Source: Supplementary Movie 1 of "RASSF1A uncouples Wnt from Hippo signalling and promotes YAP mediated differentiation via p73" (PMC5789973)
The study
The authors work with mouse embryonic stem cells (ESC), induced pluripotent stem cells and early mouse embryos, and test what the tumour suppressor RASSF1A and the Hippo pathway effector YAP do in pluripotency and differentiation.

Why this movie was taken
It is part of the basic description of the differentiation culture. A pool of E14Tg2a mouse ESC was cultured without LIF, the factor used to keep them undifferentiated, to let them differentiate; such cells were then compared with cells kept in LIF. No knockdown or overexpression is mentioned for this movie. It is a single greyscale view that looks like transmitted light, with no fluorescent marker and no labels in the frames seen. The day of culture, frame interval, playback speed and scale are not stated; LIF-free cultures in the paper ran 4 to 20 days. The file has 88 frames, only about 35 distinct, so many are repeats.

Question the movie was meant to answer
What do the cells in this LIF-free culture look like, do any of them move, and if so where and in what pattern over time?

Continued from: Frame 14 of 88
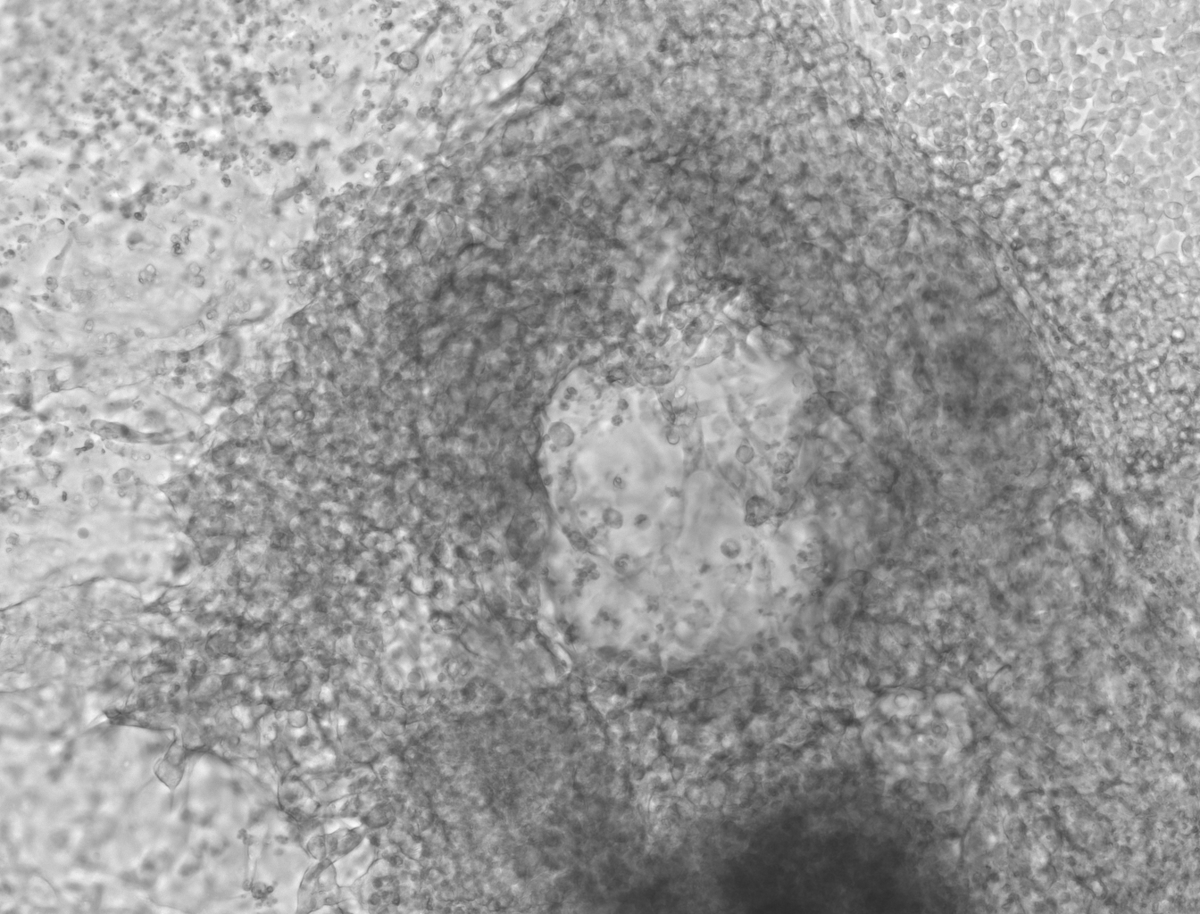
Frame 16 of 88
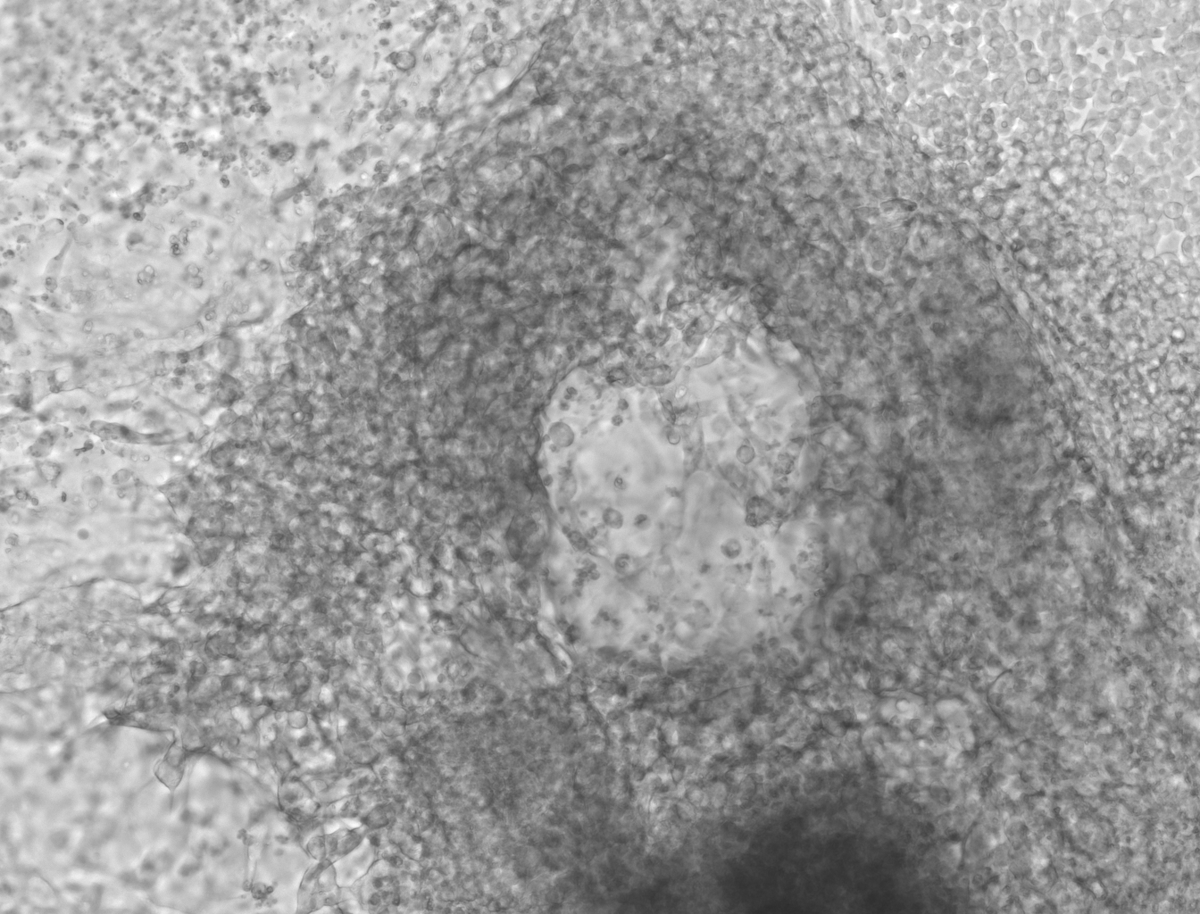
The flank beside the cobblestone-like field is relaxing again, completing its second out-and-back cycle. Its dense patch and inner wall slide back along the ring, away from the arch, mostly in frame 15, and settle further by frame 16; the upper-corner folds slacken and rounded cells re-emerge beneath them, as in frame 6. The lower part of this flank recovers slightly later than the upper part. Round bodies in the clearing keep their places, and the stromal-side flank, including its pointed cell, makes only its last small return in frame 15, so the main recoil belongs to the far side.

This flank is displaced toward the arch for about two frames and spends much longer in the recoiled position, so the recoiled position is probably rest. A pull completed within one or two frames followed by recoil spread over at least two would suit active shortening, then slower calcium clearance and elastic return in cardiomyocyte-like cells. Passive tissue released by an active neighbour could look the same, and probably applies to the stretched lower part. Both flanks repeat after nine to ten file frames, which hints at rhythm, but only two cycles leave it unproven.

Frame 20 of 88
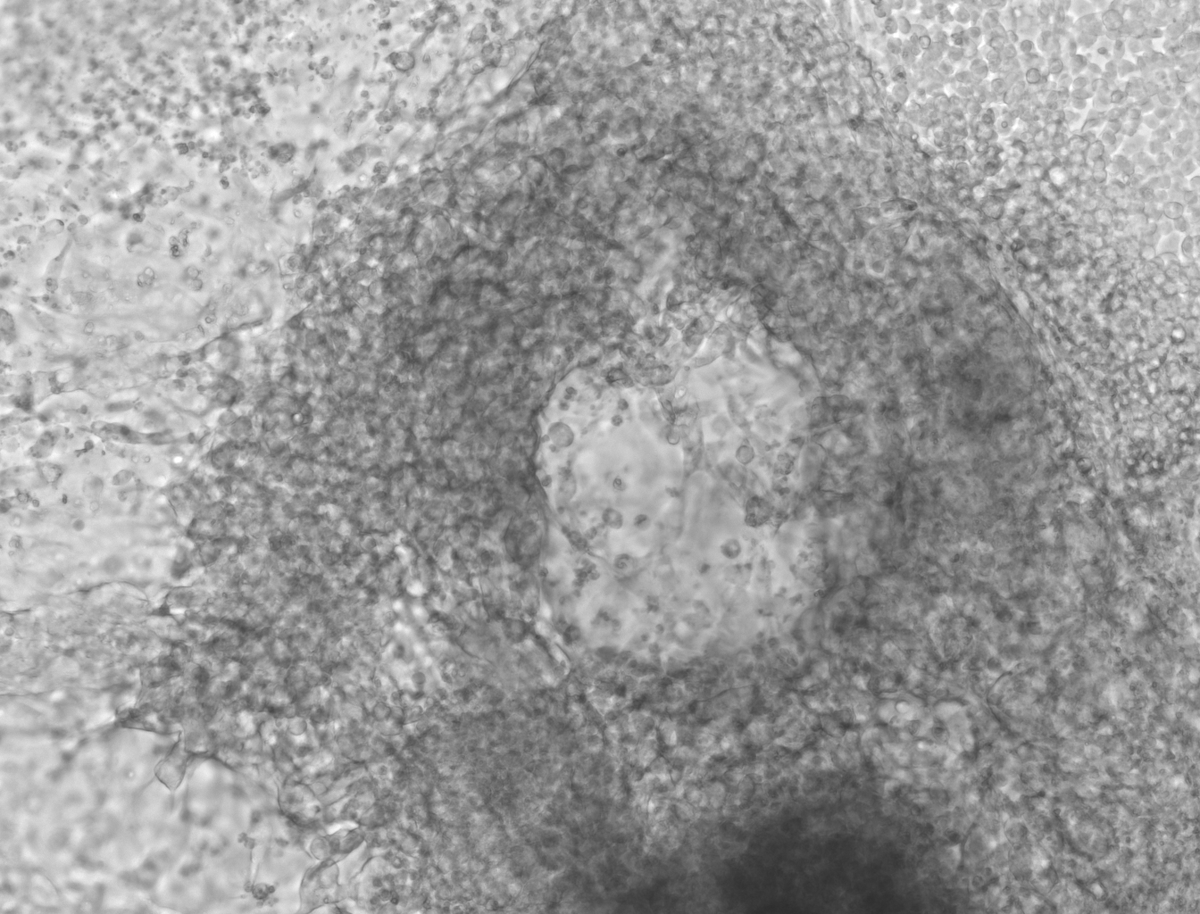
The lower stromal-side flank is contracting again after a quiet stretch. The tissue holds still through frame 18, then its outer, lower part smears abruptly in frame 19, and by frame 20 the pointed cell has been drawn about 9 pixels toward the mass while the bright, thinner patch is pulled into oblique streaks. The thin sheet just outside the margin also streaks in frame 19 as it is dragged in, whereas the hanging cell below barely moves.

The inner wall and the bright patch shift slightly the opposite way, toward the stromal outgrowth, so the flank shortens by nearly 5% from both edges toward a point near its outer margin. This is shortening within the flank rather than a pull from across the clearing, where the other flank stays still, and it repeats the contraction of frame 10.

The pull-in recurs nine to ten file frames after frame 10. Quiet, then sudden shortening suits cardiomyocyte-like cells triggered by calcium entry, although no marker confirms this. The unstated frame interval prevents a beat rate in seconds.

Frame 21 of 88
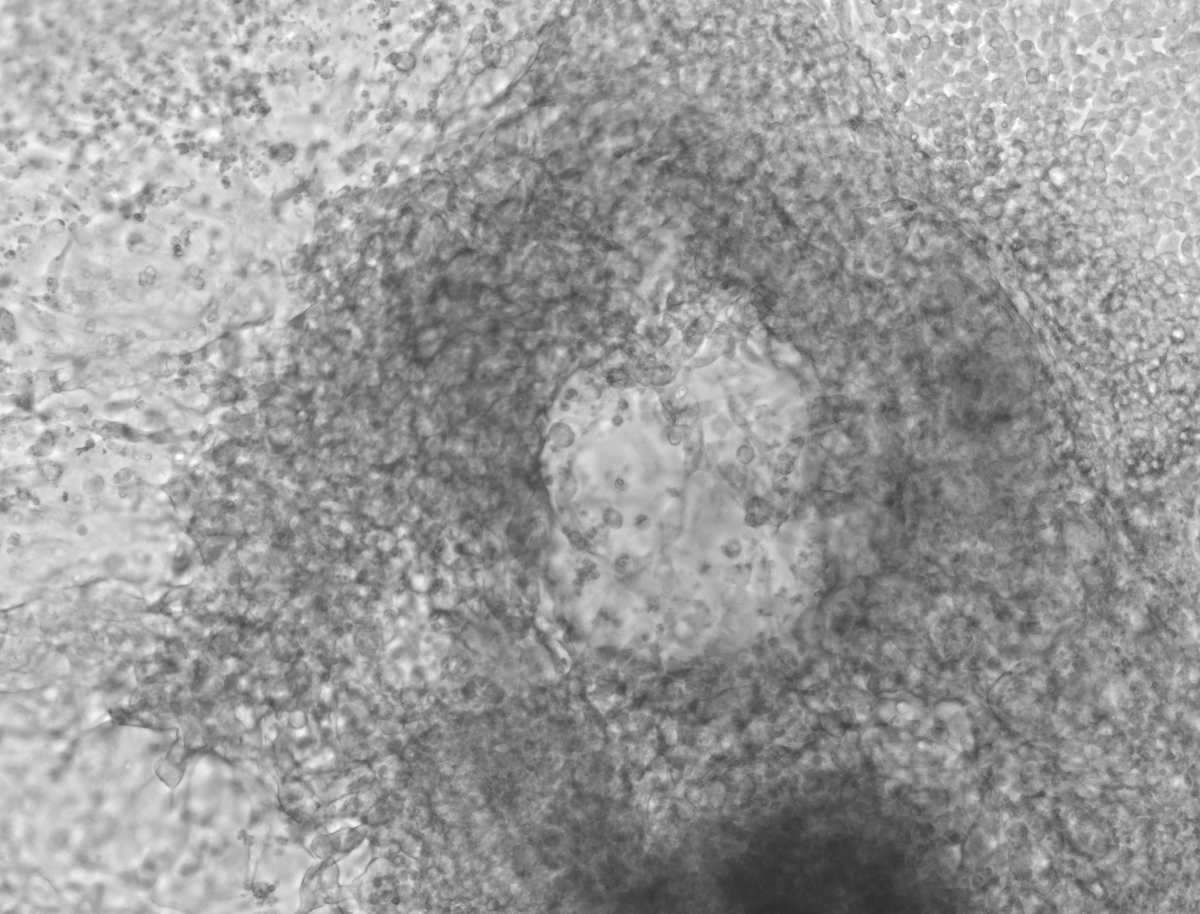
The contraction that gripped the lower stromal-side flank is letting go, while shortening moves into the tissue above it. The pointed cell springs outward again and the bright, thinner patch loses its oblique streaks, as expected when tension drops. Higher up, dark folds and streaks appear, and the inner wall bulges past a round body that stays put. Tissue from both sides converges on this region: the upper flank is drawn down toward the middle of the flank, shortening that span by about 2%, and the arch is drawn toward it as well. Release alone would not bring the arch in.

The other flank is still quiet, and its link to the arch is slightly stretched. Activity in the lower flank, then the upper flank, and next the arch and far flank, as at frame 13, would fit excitation travelling around the ring through coupled cardiomyocyte-like cells, though passive pull contributes at each border.

A closely similar handover appeared at frames 3, 12 and 21, with this one caught slightly earlier in its course than the first, so the spacing is a little over nine file frames. Three evenly spaced recurrences make rhythmic beating well supported, although the true rate in seconds is unknown.

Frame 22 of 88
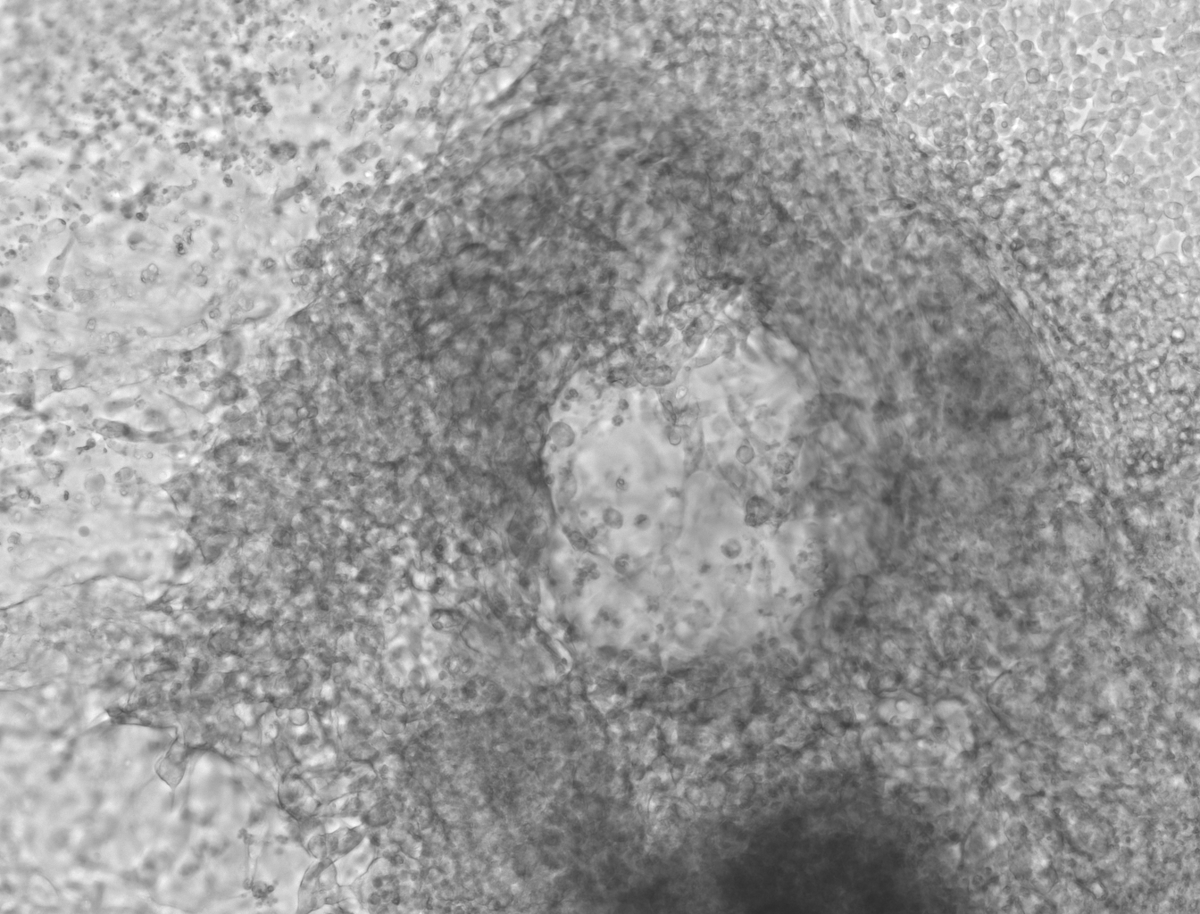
Contraction is now strongest between the upper stromal-side flank and the arch. Although its streaked cells regain distinct outlines, the upper flank has not held still: it reverses its earlier downward tug and slides about 10 pixels toward the arch, closing the span between them by nearly 5%, the tightest it has been in this beat. The inner wall stays near the same fixed round body, and the pointed cell remains outward, so the lower flank is at ease while the upper flank works.

Across the clearing, the flank beside the cobblestone-like field shows early signs of its turn. Its upper deep tissue smears and begins to slide toward the arch, the dense patch shifts slightly the same way and the corner folds look sharper, while the outer cobblestone-like cells keep their places. The link from arch to far flank, slightly stretched a frame ago, has shortened by 2 to 3%, so the shortening zone itself is crossing the arch.

A third repeat of this order makes chance or independent pacemakers less likely. Excitation spreading through coupled, cardiomyocyte-like cells fits well, but mechanical drag could give part of the sequence, and only a calcium or voltage signal would separate them.

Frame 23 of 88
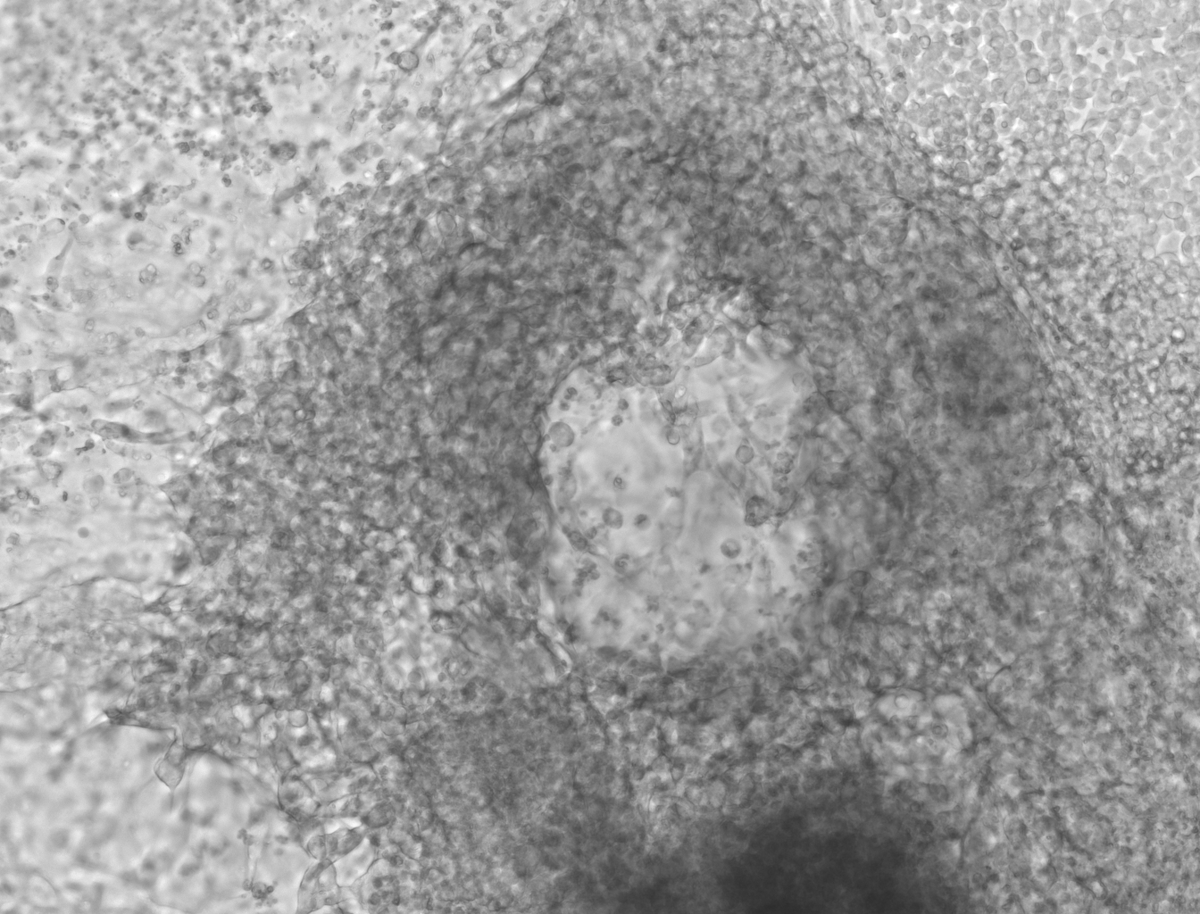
The flank beside the cobblestone-like field is now at its greatest displacement while the upper stromal-side flank lets go, so activity overlaps only briefly between the two sides. In the far flank, the upper inner wall has been drawn about 15 pixels, mostly along the ring toward the arch, and the dense patch follows. The link between arch and flank is about 5% short, cells at its upper end crowd over the thin, bright tissue there, and the corner folds sharpen. Below this, the body of the flank is stretched by about 3%. At the outer margin, a short dark mark lengthens into a crease, as if the moving tissue is compressed against the fixed, aligned cells there. On the stromal side, the inner wall backs away slightly from the fixed round body and the upper flank slides back from the arch; the pointed cell is nearly at rest, having been released earlier.

This repeats the frame 14 stage after about nine file frames. Cardiomyocyte-like cells shortening one region after another would probably produce this handover. Because the lower part of the far flank lengthens rather than shortens, it is probably dragged, while the active zone reaches only its upper end.

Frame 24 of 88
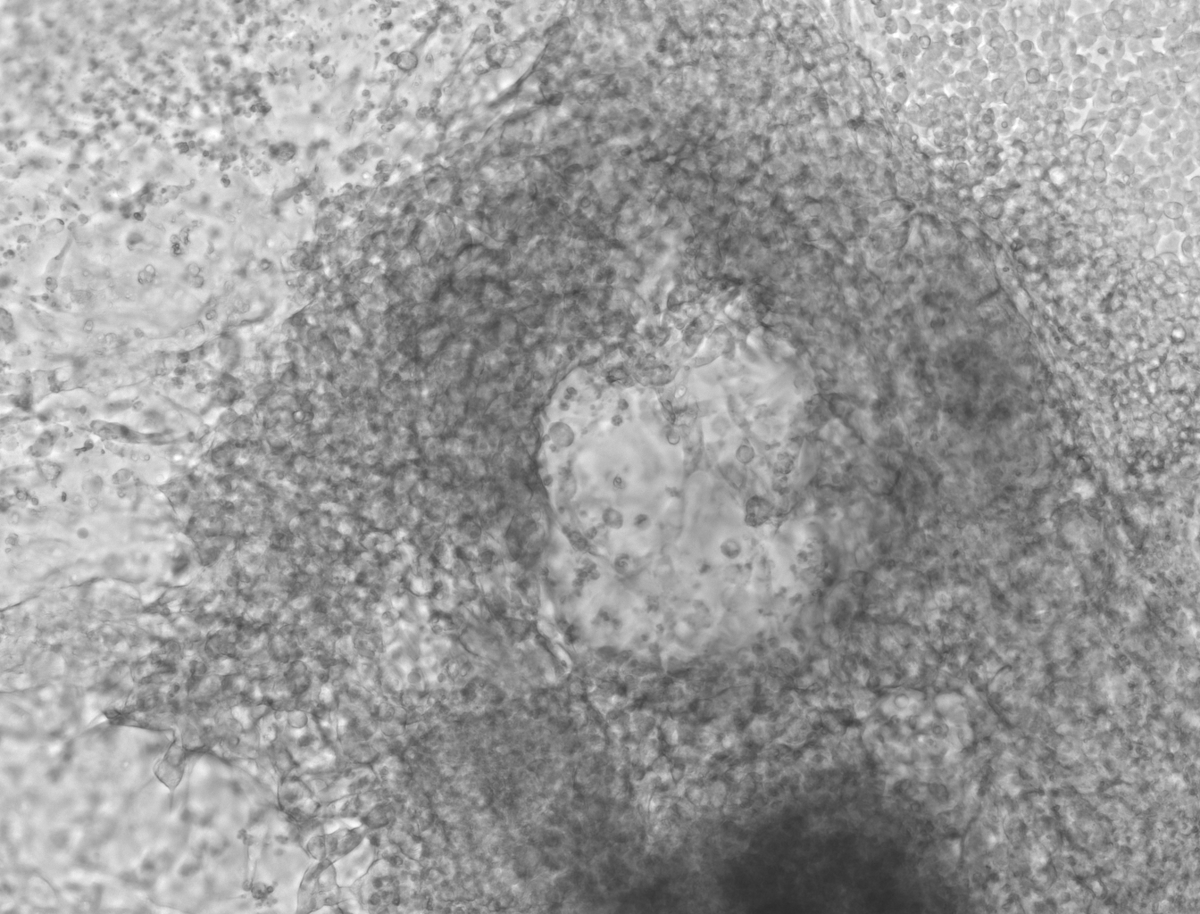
The upper end of the flank beside the cobblestone-like field has passed its peak and is relaxing, while its lower part is still held. The upper inner wall and dense patch have already slid back by almost half, away from the arch, and rounded cells re-emerge beneath the corner folds. Lower down, the tissue keeps nearly all of its displacement toward the arch, and large clear cells there blur. The stretched part has therefore moved downward along the flank, as expected if the pull is released from its upper end first and the passive tissue below follows.

The crease at the outer margin, already present at the peak, stays sharp. It ends against aligned, elongated cells that scarcely move, so it probably marks tissue still compressed along that anchored edge; late local shortening could also sustain it.

The stromal-side flank makes only the last of its return, and its pointed cell is at rest, which makes a fresh pull from there an unlikely cause. This recoil comes about nine file frames after the one at frame 15, extending the recurrence. Uneven release would fit cardiomyocyte-like cells relaxing region by region, though stiffness and anchorage of passive tissue could shape it as well.

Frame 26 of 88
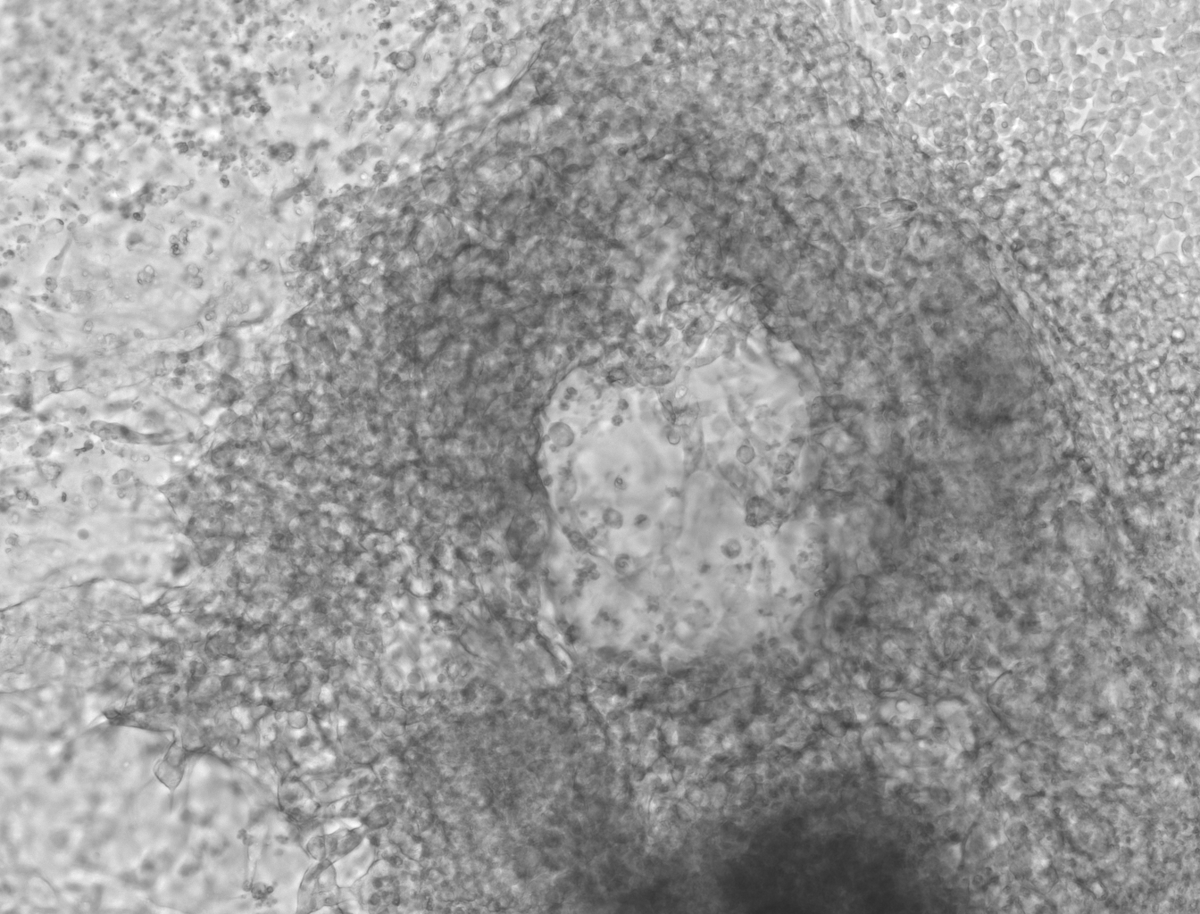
The flank beside the cobblestone-like field is back close to its resting position, closing this side's third cycle. Most of the remaining recoil comes by frame 25: the dense patch returns, the upper inner wall slides back from the arch, and the lower tissue that lagged at frame 24 now follows. By frame 26 there is little further travel, the corner folds have slackened and the crease at the outer margin has shrunk to the short mark seen between beats, beside aligned, elongated cells. A crease that lengthens and shortens with each pull suits temporary buckling at an anchored edge rather than lasting rearrangement.

Lower in this flank, a dark fold nearer the clearing becomes upright and darker. It had been drawn toward the arch and tilted at the peak, so this is probably its return to resting shape with the rest of the flank rather than late shortening. The stromal-side flank and its pointed cell stay still, so no visible pull from there accompanies the recoil.

This settled state resembles frames 6 and 16. Beats fall between nine and ten file frames apart, so the same stage lands on slightly different frames, and recovery recurs as reliably as contraction.

